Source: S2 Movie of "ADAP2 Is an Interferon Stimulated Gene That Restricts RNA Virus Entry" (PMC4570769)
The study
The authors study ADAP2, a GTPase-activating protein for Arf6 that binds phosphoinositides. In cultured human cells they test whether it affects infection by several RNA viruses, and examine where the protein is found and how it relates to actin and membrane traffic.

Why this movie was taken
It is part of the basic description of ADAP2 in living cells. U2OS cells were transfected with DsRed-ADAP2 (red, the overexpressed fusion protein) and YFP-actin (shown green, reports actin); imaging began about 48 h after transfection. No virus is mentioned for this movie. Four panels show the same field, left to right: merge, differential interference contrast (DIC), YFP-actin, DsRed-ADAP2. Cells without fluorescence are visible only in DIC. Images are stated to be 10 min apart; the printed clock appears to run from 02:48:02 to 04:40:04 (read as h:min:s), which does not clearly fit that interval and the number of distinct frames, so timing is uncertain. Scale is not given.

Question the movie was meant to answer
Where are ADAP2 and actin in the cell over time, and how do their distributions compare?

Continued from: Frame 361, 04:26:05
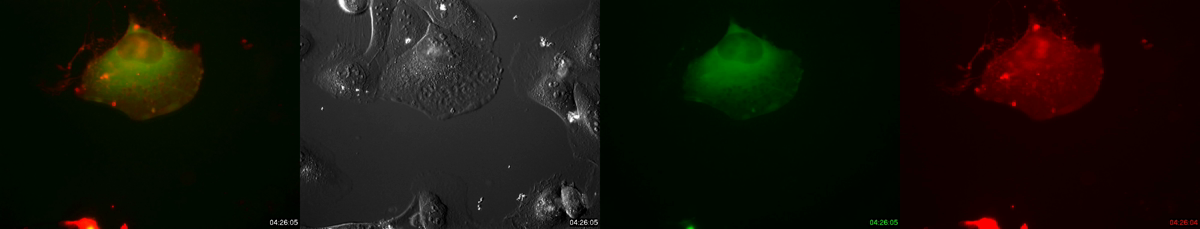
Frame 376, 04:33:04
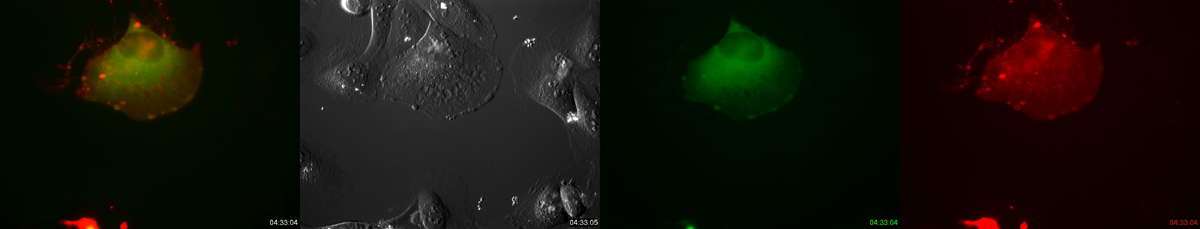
The cell is blebbing again, this time along its lower margin, while the far edge of the lamella becomes smoother. DIC shows new rounded bodies on the lower edge. Several carry both YFP-actin and ADAP2, which again fits membrane around actin-containing cytoplasm. In other cells, blebs recur where the cortex has weakened, so local weakening probably shifts along this margin.

Near the neighbour-facing lower margin, the single compact ADAP2 body gives way to a dim ring with a small bright spot on each side. DIC shows a rounded body at the ring and YFP-actin fills it about twice as brightly as the cytoplasm around it, so the ring is probably a new bleb. The two spots have no actin peak, like the compact body before them, so either could be that body, shifted or divided. The distinction between actin-filled blebs and actin-poor ADAP2 bodies therefore still holds here.

Beside the nucleus, ADAP2's irregular cluster condenses into one body, while its patch over the nucleus tilts and spreads toward that side as DIC granules rearrange there. Vesicles probably regrouped, although focus may contribute. YFP-actin matches neither, so shared signal remains mainly at the margin.

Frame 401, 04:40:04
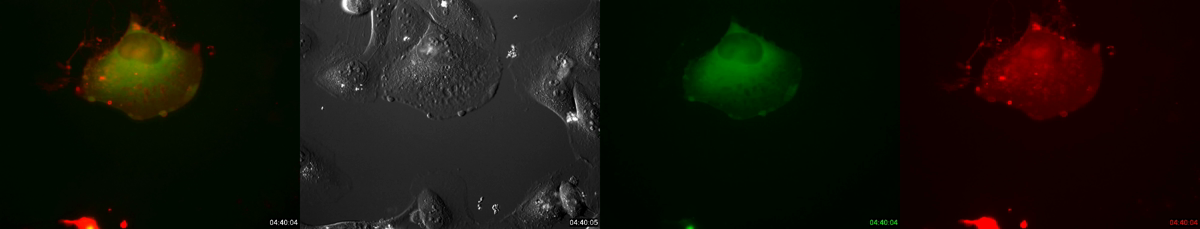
The cell now shows fewer, larger blebs. DIC shows the small bodies along the lower margin replaced by a few rounder ones. ADAP2 rings the largest, toward the far lamella, and another nearer the neighbour, and YFP-actin fills both, while a separate actin-rich streak lies along the far margin. Small blebs may have merged, but these are more likely new ones formed since the last image.

Near the neighbour-facing lower margin, the ADAP2-rimmed bleb is gone, but a sharp, bright ADAP2 body stands where the spot on its neighbour-facing side was, again without any actin peak. It is probably the same actin-poor body seen there before the bleb formed, so it outlasts the blebs around it. A large endosome or attached membrane fragment both remain possible.

ADAP2's tilted patch becomes a rounded haze over the nucleus, probably regrouped vesicles, though focus or some nuclear ADAP2 could contribute. The bright body beside the nucleus stays put with little change in brightness, whereas the compact body at the flap tip becomes an irregular group of spots. Actin matches none of these.

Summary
ADAP2 promotes GTP hydrolysis by Arf6, which in other cells links membrane recycling to cortical actin, and binds phosphoinositides. In this overexpressing U2OS cell, DsRed-ADAP2 fills the cytoplasm and concentrates where its edge overlaps neighbours and in puncta near the nucleus (02:48:02). Most puncta rearrange by 03:02:03, so they are probably mobile vesicles, but one sharp punctum stays beside the nucleus throughout. By 03:09:04 one side collapses toward the nucleus, removing almost a fifth of the actin-filled area, probably by contraction and adhesion release, and leaving ADAP2-rich strands that persist to 04:40:04. The opposite lamella stays spread, and the nucleus later drifts toward the contracted flap by about two fifths of its length. ADAP2 packs beside the nucleus together with an actin peak (03:09:04 to 03:37:04), then spreads and regroups without one, although focus changes may contribute. Blebs, absent before the retraction, appear from 03:16:04 and keep changing along the margin, with ADAP2 at the rim and actin-containing cytoplasm inside. YFP-actin stays largely diffuse, with weak edge spots and a few thin bundles. The movie holds 17 distinct images seven minutes apart by the clock.

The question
The movie answers it partly. ADAP2 is cytoplasmic but enriched at cell contacts and puncta (02:48:02), near the nucleus (03:23:04, 03:51:04), and along retraction strands. YFP-actin is smoother. Away from the edge, about a third of ADAP2 spots sit on raised actin, against about a sixth of random sites; the fraction rises to roughly half just after the retraction (03:09:04 to 03:37:04). At the edge it is about two thirds against two fifths. The two signals meet mainly in the perinuclear cluster after contraction, the contracted flap and blebs (03:09:04, 03:30:04, 03:58:04, 04:33:04), where thick or folded cytoplasm could explain the overlap. A bright ADAP2 body near the lower margin has no actin peak at all (04:26:05, 04:40:04). The distributions therefore differ, with limited local sharing. The soluble actin pool could hide thin coats or filaments, and no marker identifies the vesicles. In the study's other ADAP2 movies, ADAP2 rings large vacuoles visible in DIC deep inside cells; the clearest rings here lie at the margin and are filled with actin, so they are better read as blebs than macropinosomes. One overexpressing cell without a control cannot show that ADAP2 interacts with actin or changes it.

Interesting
1. ADAP2-rich strands and beads remain outside the cell for about 90 minutes after retraction, and faint actin follows the longest of them. They are probably retraction fibres, and the beads may be migrasomes, which contain PI(4,5)P2 in other cells (PMC10397319). I am fairly confident about retraction fibres, but not migrasomes. Test with a membrane dye, tetraspanin-4 and a phosphoinositide-binding mutant of ADAP2.

2. The cell retracts abruptly, and blebs appear only afterwards. ADAP2 might loosen adhesions or membrane-cortex attachment through Arf6, but light stress or overexpression could do the same. An unlabelled cell in the same field divides and one daughter spreads (03:30:04 to 03:51:04), so the imaging was not grossly toxic to all cells. In other cells a bleb lasts only a few minutes (PMC4632591), so single bleb cycles are not resolved. Compare GAP-dead ADAP2 and tag-only cells at matched light doses and faster sampling, with and without myosin inhibition.

3. The perinuclear ADAP2 cluster forms with the contraction and contains a compact actin spot that fades when the cluster spreads (03:44:04). It may be endosomes gathered with associated actin, or vesicles packed in a thick ridge of cytoplasm. Confidence in the overlap is high, in its meaning low. Test with a volume marker, F-actin labelling, Rab8, Rab11 and LAMP1 markers, and fast confocal stacks, which would also separate vesicle clustering from focus changes.

